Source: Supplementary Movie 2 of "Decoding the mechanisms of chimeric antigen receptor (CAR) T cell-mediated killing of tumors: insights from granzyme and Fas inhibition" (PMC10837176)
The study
The authors pair single human CAR T cells with single tumor cells in nanowells and film them by time-lapse microscopy (the TIMING assay), to test which cytotoxic mechanisms the T cells use. One test is to overexpress PI9, an inhibitor of granzyme B, in the tumor cells.

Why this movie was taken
It is an example from the PI9-overexpressing condition. One nanowell is shown, with a CD19-specific 4-1BB CAR T cell from a healthy donor (effector, green, PKH67 dye) and a NALM6-PI9 leukemia cell (target, red, PKH26 dye; this line was also sorted for mCherry). No other inhibitor is stated. Purple is the death marker, Annexin V Alexa Fluor 647. Colors are overlaid on brightfield. The clock is HH:MM, from 00:00 to 06:00; the methods give 73 time points over 6 h, about 5 min apart. Scale bar 25 µm. Text beside the well is added annotation.

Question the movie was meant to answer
How do the CAR T cell and the PI9-overexpressing tumor cell behave over time, do they make contact, and does the death marker signal change in either cell?

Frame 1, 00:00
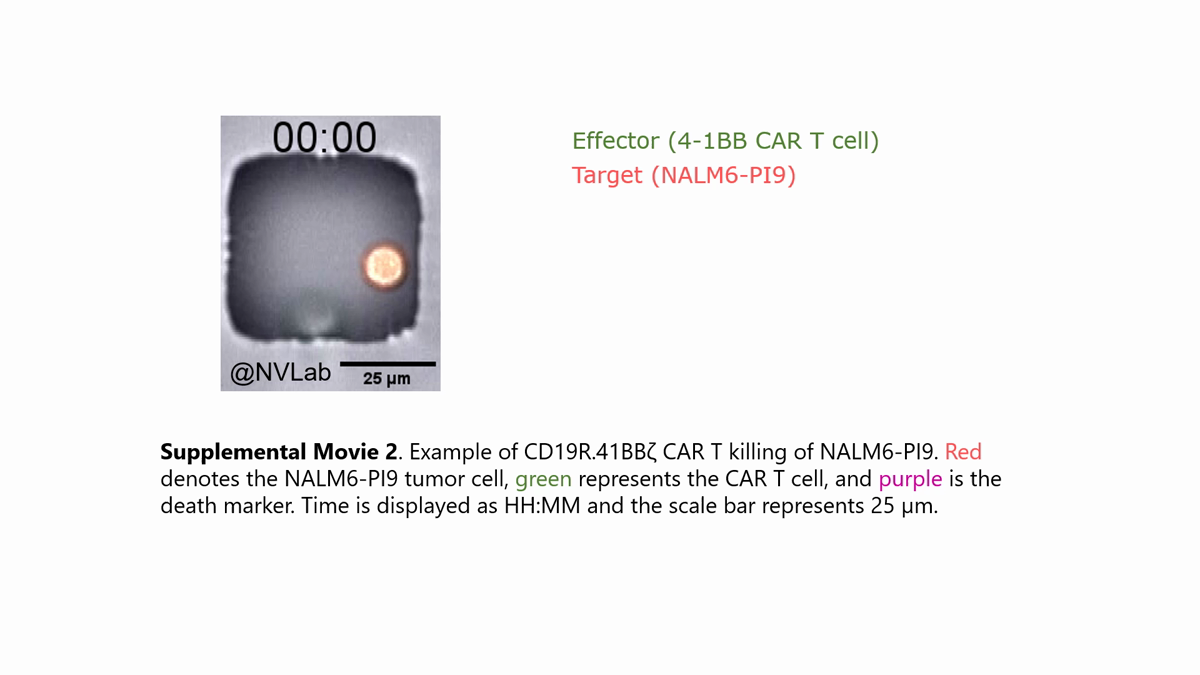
The system is a one-on-one encounter between a CD19-specific CAR T cell and a NALM6 leukemia cell, confined in a well about 50 µm wide so that neither can leave or get help from other cells. NALM6 is a B-lineage line that carries CD19. In general, when the CAR binds CD19, its CD3ζ and 4-1BB domains signal, the T cell forms a synapse, and it releases perforin and granzymes toward the target; it can also engage death receptors such as Fas. This target overexpresses PI9, a serpin that binds and inactivates granzyme B in the cytosol, so the experiment asks whether the T cell can still kill when that route is blunted, perhaps through other granzymes, perforin damage or Fas. Annexin V reports death by binding phosphatidylserine once it is exposed at the cell surface.

At the start the two cells have not met. The tumor cell is round, about 11 µm across and strongly PKH26/mCherry-labelled, resting near one side wall. The T cell, only faintly marked by PKH67, lies against the adjacent wall, with centers roughly 20–25 µm apart. Neither cell shows Annexin V signal, so there is no sign of death before contact, and the T cell must probably migrate to find its target.

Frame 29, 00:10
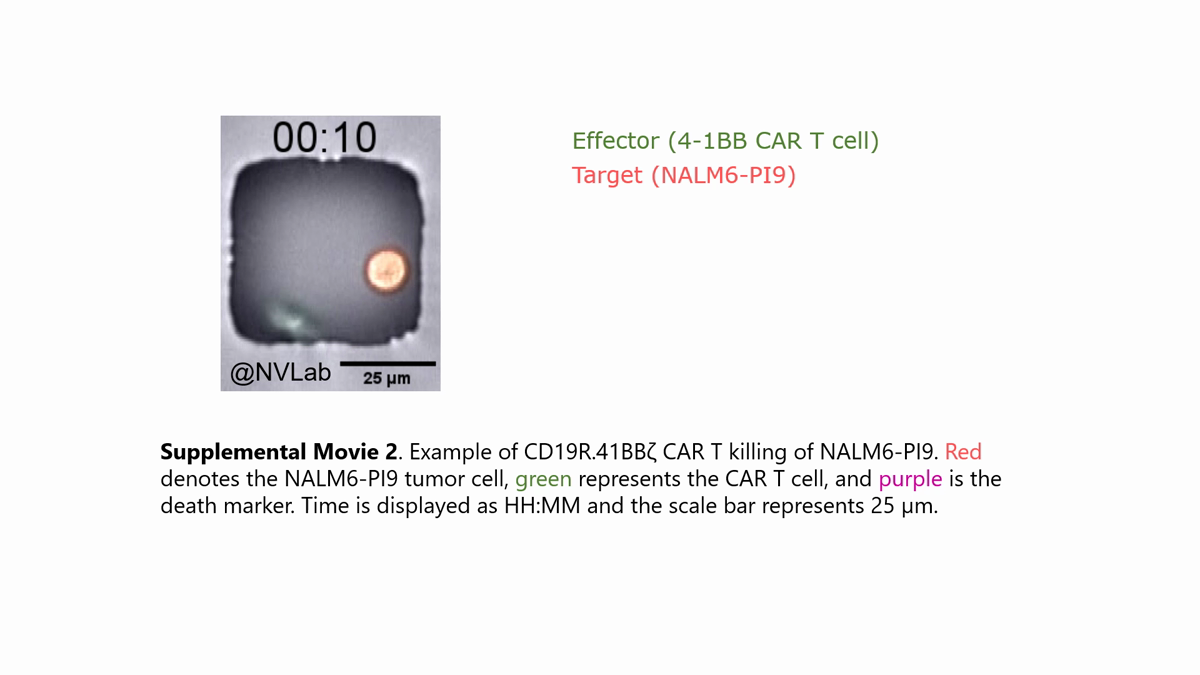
The CAR T cell has begun to crawl, but it is searching rather than homing. Over ten minutes it shifts roughly 6–7 µm along its wall, away from the leukemia cell, widening the gap between centers to nearly 30 µm. It now looks elongated along the wall rather than diffuse, which fits the polarized form that T cells in general adopt when actin pushes out the front and myosin contracts the rear. The whole well is coming into focus over the same minutes, however, so some of this sharpening, and the brighter PKH67, is optical; a true change of shape is probable rather than certain, and the brightness says nothing about activation.

Moving away suggests that the T cell does not sense its target at this distance. The CAR can bind CD19 only by direct membrane contact, so no killing signal should have started. The NALM6-PI9 cell fits this: it stays round and in place, and neither cell shows Annexin V.

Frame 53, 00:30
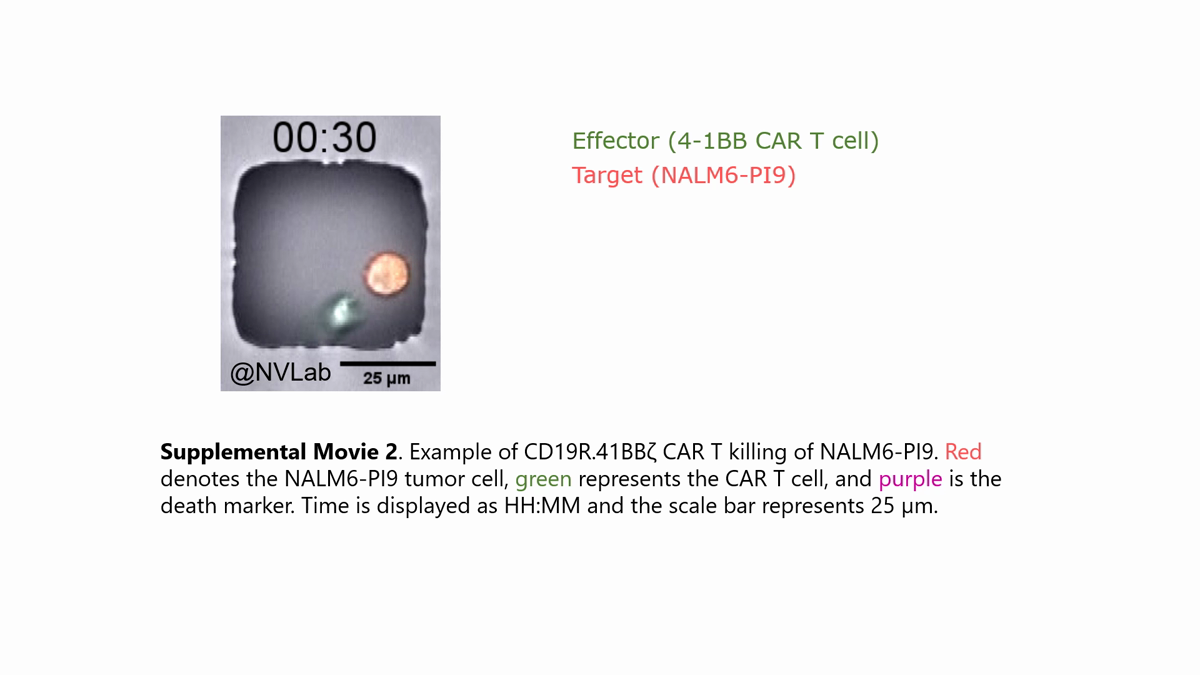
The CAR T cell turns around and comes close to the leukemia cell, but does not settle into a lasting synapse. It is still near its wall at 00:15, then swings its bright end inward and stretches along a line toward the target. At 00:25, after a burst of roughly 2–3 µm/min, its leading tip comes within about 2 µm of the NALM6-PI9 surface. By 00:30 it has pulled back into a compact body, leaving a gap of a few micrometers. The approach need not mean chemotaxis, since a wandering cell in so small a well will soon meet its neighbour.

The T cell is blurred while the target is fairly sharp, so the two probably sit at different heights, and closeness in this view need not be membrane contact. If there was a touch, it was too brief or too small for CAR–CD19 binding to stop migration. In other work, cytotoxic T cells can deliver granules within minutes, so a hit cannot be excluded. The target remains round and both cells lack Annexin V signal, so no death has begun visibly.

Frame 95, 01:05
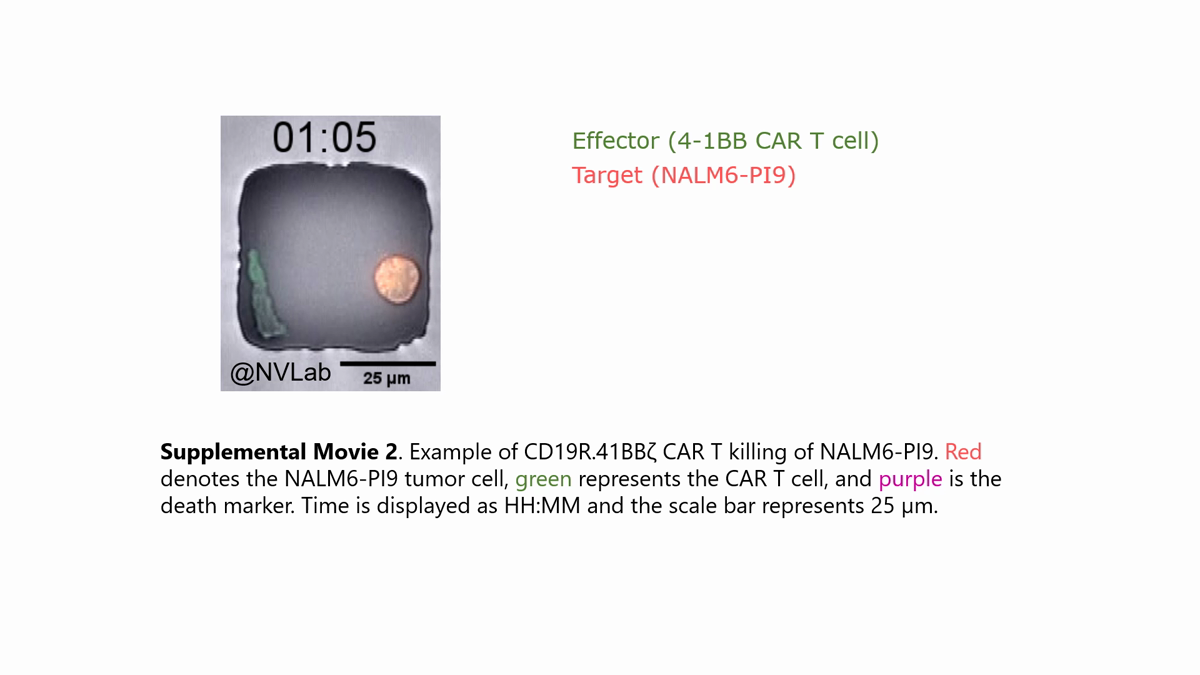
The CAR T cell has become a fast patroller and sweeps across the whole well without forming a stable synapse. It retreats to its wall by 00:35 and moves farther from the target along it by 00:40, rounds up at 00:45, and stretches toward the leukemia cell at 00:50, but this second approach stops about 6 µm short. It then leaves its wall. By 01:00 it has crossed to the opposite side of the well, about 25 µm in five minutes, with a broad ruffled end in front and a narrow tail trailing on the target's side, about 8 µm from it. By 01:05 it has moved another 30 µm or so and lies along the wall opposite the target, about 35 µm away center to center. These steps of 5–6 µm/min are fast amoeboid crawling, and they carry it past its target without a pause.

At 01:05 it is a thin, sharply outlined cell nearly 25 µm long, with dimmer, more even PKH67. It was blurred before 00:55 and is sharp from 01:00, so it has probably come down onto the well floor, flattened and adhered, perhaps through integrins. CAR signalling generally arrests T cells, so continued roaming suggests that no earlier touch delivered a lasting stop signal.

The NALM6-PI9 cell stays intact and roughly round, and neither cell shows Annexin V, making an early lethal hit less likely but not excluded.

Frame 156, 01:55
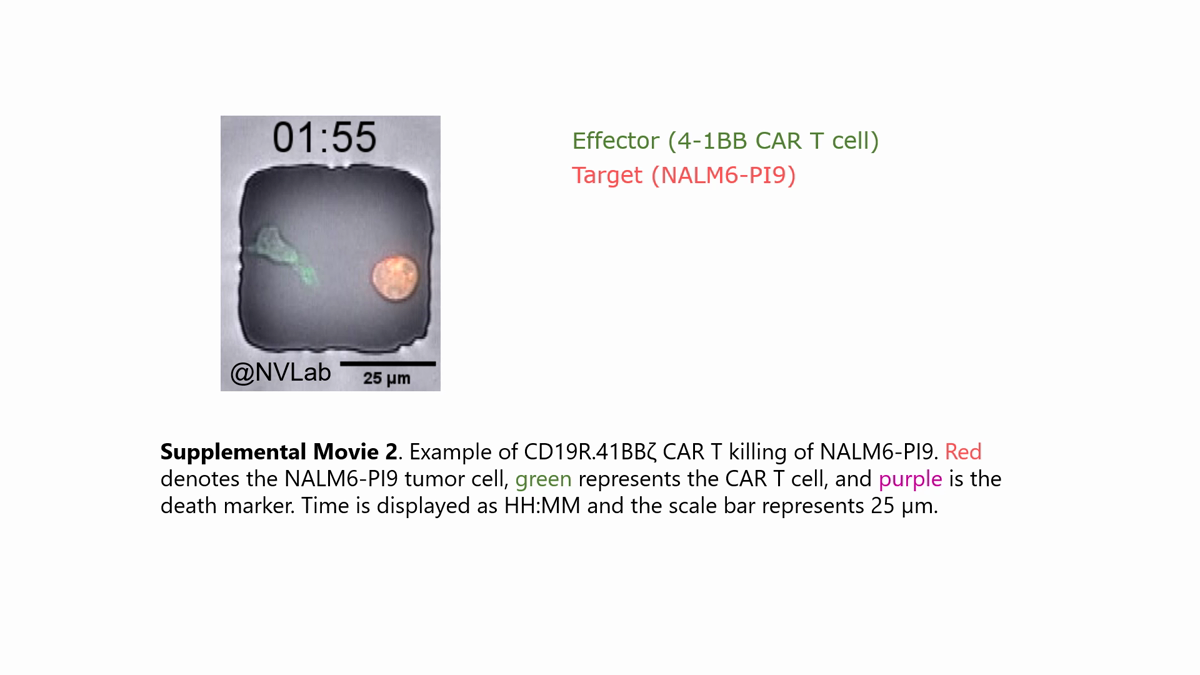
The CAR T cell makes a third close pass by the leukemia cell, this time facing it with a ruffled front, and leaves again without a stable synapse. It peels off the far wall by 01:10, then rounds up and slows about 15–20 µm from the target, center to center, at 01:20–01:25. At 01:30 it extends a ruffled end with fine spikes toward the target, ending about 2–3 µm short. By 01:35 it has turned aside into a broad, ruffled end and a narrow tail, and it moves in the direction of the broad end, as expected if actin drives that front and the tail is a uropod. It slips past the target to the corner of the well by 01:45. It then crosses back nearly 30 µm in five minutes (5–6 µm/min) by 01:50, and slows as it reaches the opposite wall by 01:55.

The spikes show a cell exploring its surroundings at close range. No contact is resolved, so CAR–CD19 engagement probably did not occur, although a brief graze between time points or by an unresolved protrusion is possible. Speeding up on departure argues against a CAR stop signal.

The NALM6-PI9 cell stays intact and both cells lack Annexin V. This survival therefore says nothing yet about PI9 protection, because no sustained attack has been seen.

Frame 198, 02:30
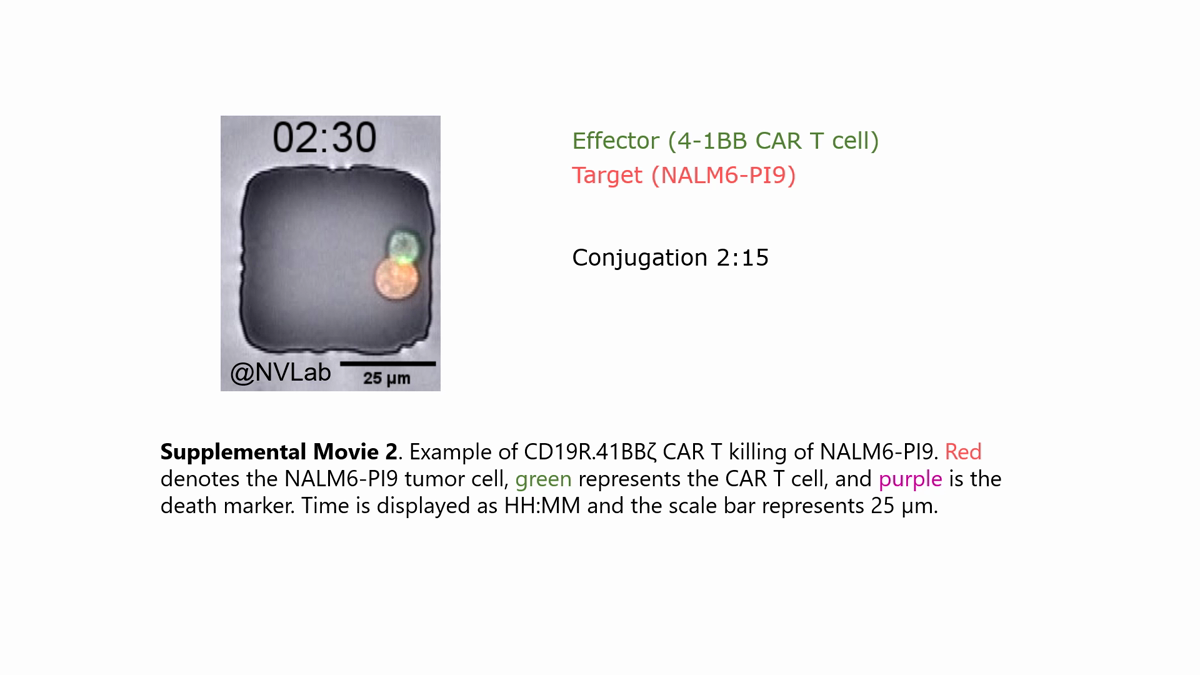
The CAR T cell has finally caught the leukemia cell and switched from patrolling to a stable conjugate. It lingers near the far wall until 02:05, then crosses about 20 µm in five minutes (roughly 4 µm/min), broad front leading and tail behind. At 02:15 the front meets the NALM6-PI9 cell while the tail still trails; by 02:20 the tail is gone and the T cell has rounded to about 8 µm against the target. It is still attached at 02:30, agreeing with the annotated conjugation at 2:15.

Stopping and losing the uropod within minutes of touching is the arrest that earlier passes lacked, so the CAR has probably engaged CD19 and started a synapse. PKH67 is brightest near the contact, perhaps from membrane gathering there, though overlapping cells could also cause this; it does not report granule release.

Killing, including any PI9-resistant route, can now be timed from this contact. After 15 minutes the target remains round and neither cell shows Annexin V.

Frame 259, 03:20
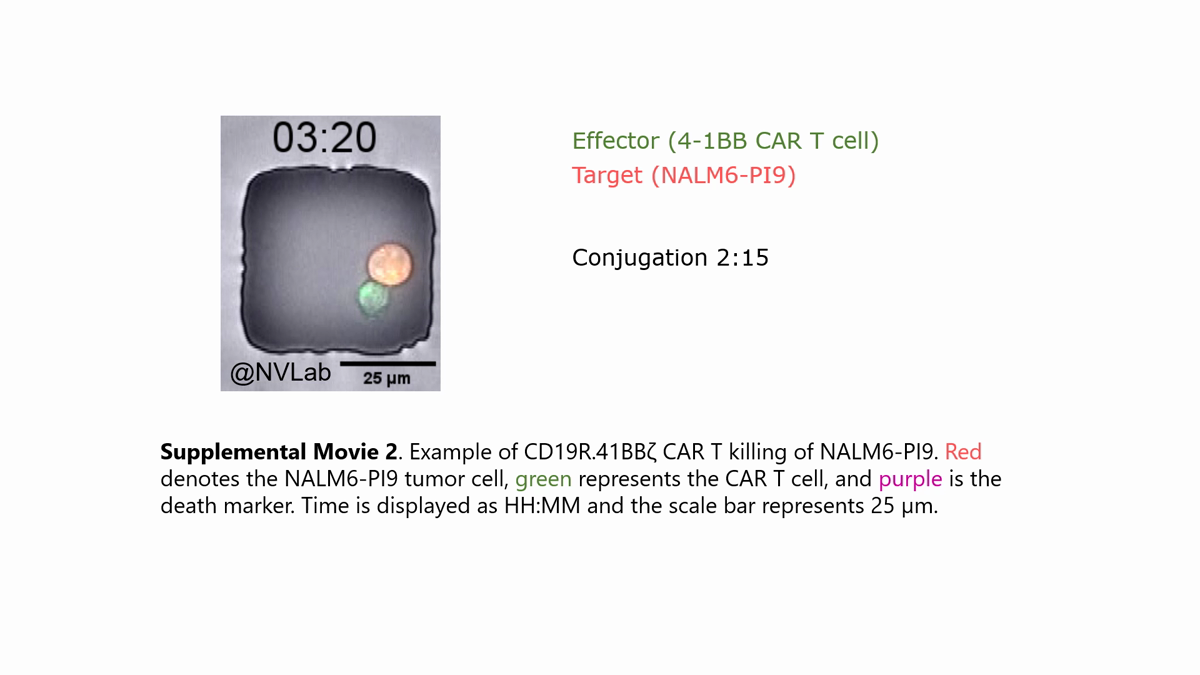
The CAR T cell stays with the leukemia cell but starts moving again, so the pair becomes a mobile, pivoting conjugate. The T cell remains rounded on the same side of the target until 02:45. By 02:55 the pair has moved about 12 µm along the wall and the T cell looks ragged. By 03:00 the NALM6-PI9 cell has swung to the opposite side of a nearly stationary T cell, shifting about 16 µm. The two overlap at 03:05 and lie side by side at 03:10. By 03:15 the target has been carried about 13 µm off the wall, and by 03:20 it has moved back 9 µm with the T cell on its other side again. From 02:50 to 03:10 the target also overlaps the T cell and goes partly out of focus, so it has probably been lifted or rolled over the T cell.

NALM6 grows in suspension and barely moved before contact, so the T cell's actomyosin is probably dragging and pivoting it through adhesion, perhaps LFA-1 and CAR–CD19 bonds. The cells touch at every time point, though brief detachment in between is possible. The arrest that followed first contact was therefore temporary: the contact lasts, but probably as a shifting, kinapse-like interface. In other work, T cells can keep durable interactions without a stable synapse (PMC5775504).

About 65 minutes after conjugation, the target remains intact and neither cell shows Annexin V. Slow killing, PI9 protection or weak granule delivery could each explain this delay.

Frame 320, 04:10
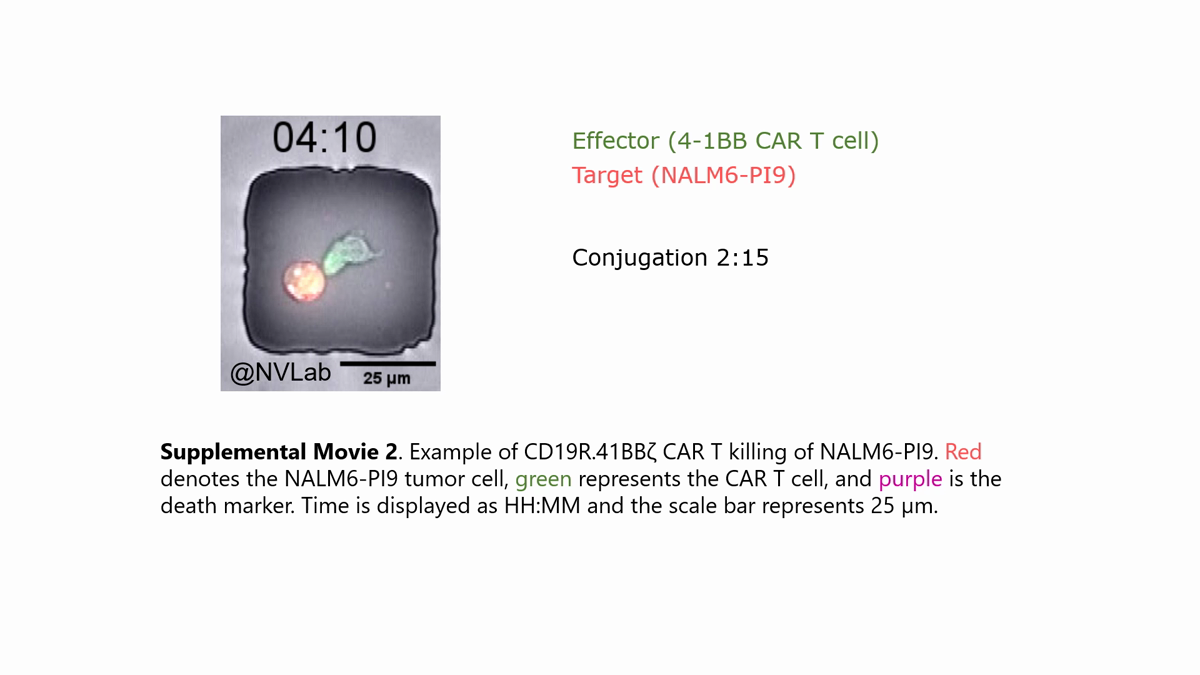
The leukemia cell has probably begun to die, about 90–95 minutes after conjugation. The T cell first goes on pivoting its partner: between 03:25 and 03:30 the NALM6-PI9 cell swings roughly 18–20 µm from one side of an almost stationary T cell to the other, then both cells move on across the well. At 03:35–03:40 the T cell lies spread along the target, and by 03:45 it has rounded against it, while the target's surface roughens and its contents look grainier. At 03:50 the target is divided into lobes with small blisters at its edge, and blisters are still present at 03:55, on the side away from the T cell, as expected if its cortex is blebbing. By 04:00 it is round again but smaller, about 10 µm across against 11 µm before, and filled with bright granules. This persistent change makes simple deformation by the T cell less likely.

In apoptosis, caspase-cleaved ROCK1 drives blebbing and forceful contraction (PMC8087448). Here Fas, other granzymes or granzyme B that escaped PI9 could be the trigger; the movie cannot tell them apart. At most a trace of Annexin V appears at the target's edge from 04:00, close to what the PKH26/mCherry overlap would hide, so phosphatidylserine exposure is absent, just starting or too weak to call.

By 04:10 the T cell repolarizes, its ruffled end facing away and its narrow end still touching the target. It may be starting to detach, which in other work follows caspase activation in the target (PMC6470706).

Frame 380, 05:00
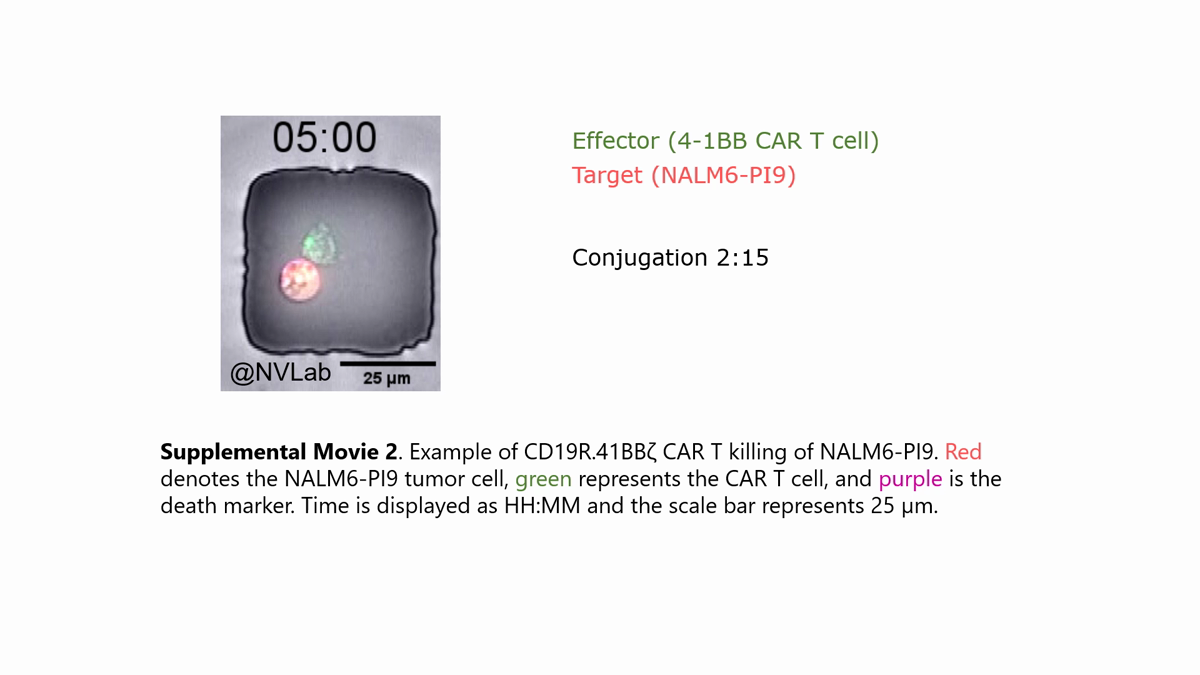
The leukemia cell now appears to expose phosphatidylserine, supporting the earlier reading that it is dying. A faint Annexin V tint at the NALM6-PI9 cell's edge passes anything seen before blebbing by about 04:20, stays weak through 04:55, and forms a clearer, uneven rim by 05:00, roughly 125–165 minutes after conjugation. The first tint therefore follows the blebbing by about half an hour or less. The overlap with PKH26/mCherry makes the exact onset uncertain. In apoptosis, caspases activate the scramblase Xkr8 and lipid flippases are inactivated (PMC12592367), so a slow rise at the rim of a round, granular cell that stays shrunken at about 10 µm fits apoptosis better than abrupt lysis. PI9 has therefore probably not prevented death, but the movie cannot show whether it delayed it or which pathway caused it.

The CAR T cell does not detach, contrary to what I suggested at 04:10. It shortens, stretches away again at 04:20–04:25 with its narrow end at the target, then pulls back and stays compact against it from 04:30 to 04:50, apart from a short process pointing away at 04:45. By 05:00 it is ragged with patchy PKH67, probably repolarizing, and shows no clear Annexin V signal.

